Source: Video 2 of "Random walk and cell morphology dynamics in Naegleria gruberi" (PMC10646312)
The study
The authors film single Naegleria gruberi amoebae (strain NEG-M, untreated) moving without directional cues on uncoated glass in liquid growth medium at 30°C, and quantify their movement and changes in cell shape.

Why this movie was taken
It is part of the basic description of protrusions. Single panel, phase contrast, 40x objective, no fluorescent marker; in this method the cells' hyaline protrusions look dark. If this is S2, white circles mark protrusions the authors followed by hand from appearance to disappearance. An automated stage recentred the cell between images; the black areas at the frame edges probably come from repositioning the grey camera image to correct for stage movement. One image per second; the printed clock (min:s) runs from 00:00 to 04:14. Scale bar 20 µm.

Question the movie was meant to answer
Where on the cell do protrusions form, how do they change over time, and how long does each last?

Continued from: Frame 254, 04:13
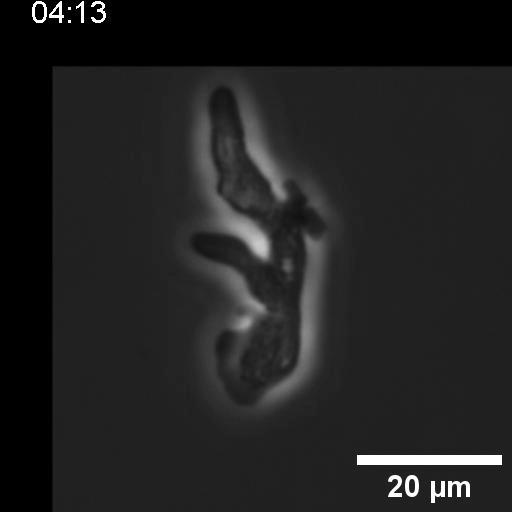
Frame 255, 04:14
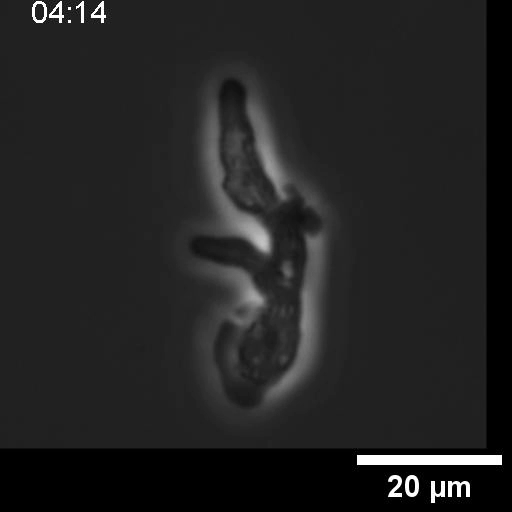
The amoeba ends the movie still pulled between three protrusions. The long arm swings a little toward the body axis and its hyaline tip moves outward, bringing the span to about 45 µm. The dark knot draws in by roughly 1 µm, consistent with continued contraction making it a tail. The slender finger barely extends, so actin assembly there may be slowing or balanced by contraction, though one second cannot show a lasting pause. At the opposite end, the crescent still excludes granules behind its pale band, and beside its edge a faint ringed profile becomes clearer, possibly a small protrusion lifted off the glass.

Across the movie, protrusions arose at tips, on arm flanks and occasionally on rear or concave cortex, then split, merged, refilled or withdrew. Nine were circled, and they lasted from about 13 to 52 s with a middle value near 30 s, counting one handover to a side branch as a single protrusion. Early size or filling did not predict survival, so which of these three fronts would win remains open.

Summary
The *Naegleria* amoeba moves by continually starting, splitting and withdrawing hyaline protrusions, with no lasting front. From other work, Arp2/3-nucleated actin builds its lamellar protrusions, but on glass it also makes actin-free blebs (PMC12687775); actomyosin contraction probably retracts the losers and drives cytoplasm into the survivors. At 00:00 the cell bears lobes along one side, and it then travels about 30 µm by 00:32. Hyaline margins repeatedly spread, split into lobes and fill with granules (01:03–01:10, 01:42–01:44, 03:40–03:42), moving the front along the cortex and turning the cell. Rival ends stretch the body until one collapses into a bristled tail, as by 01:28; a vigorous former-front arm also becomes a tail and retracts after 02:07, and another snaps back at 03:02. Several arms compete at 02:47. By 03:33 the cell has a narrow waist between diverging arms, then briefly polarises toward the circled end by 03:42 before rebuilding its axis nearly at right angles by 03:57. At 04:14 it is about 45 µm long, with three protrusions still competing.

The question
The movie answers most of this for one cell. Where: protrusions arise mostly at leading margins and arm tips, but also on arm flanks (02:43, 03:23–03:25), concave cortex (03:34) and near the rear (03:39), so no part of the outline is clearly excluded. How they change: they lengthen, fill, split, merge, lose and regain hyaline caps, and finally shrink to knobs or are absorbed; some are carried from the front to the rear as the cell turns (00:06–00:35). How long: nine circled protrusions lasted about 13 to 52 s, with a median of 30 s. The shortest ran from 01:13 to 01:25 and the longest from 03:05 to 03:56. The 02:06–02:54 one (about 49 s) passes to a side branch at 02:44, so it may be two. The authors followed only some protrusions, so nine from one cell are not a full lifetime distribution.

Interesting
1. Hyaline fronts repeatedly spread and then split, with granules held behind a sharp boundary (01:42–01:44, 03:40–03:42). This could be a travelling actin wave breaking up, or a bleb leaving old cortex behind, like the actin arcs seen behind *Naegleria* blebs (PMC12687775). The pattern is clear, the mechanism uncertain. Live actin imaging is not yet possible in *Naegleria*, so fix and stain the same cell moments after such a spread, and inhibit Arp2/3 or myosin separately.

2. Failing protrusions can recover: a capless knob regrows by 00:47, and a bristled arm gains a smooth tip at 03:23 before later withdrawing. Local cortex may retain signals or adhesions that permit restarting. I am fairly sure of the reversals, not of memory. Compare restart rates at former and fresh sites, with adhesion imaging.

3. Long arms collapse after apparent stalemates. The body nearly stalls from 02:02 to 02:07 before an arm retracts near 2 µm/s; later an arm tip stays fixed on the glass from 02:58 to 03:01, then snaps back about 5 µm in one second. Adhesion may hold tension until it fails, making detachment choose the direction. Moderately sure, since adhesion is invisible here. Test with interference reflection, traction force microscopy and less adhesive glass.

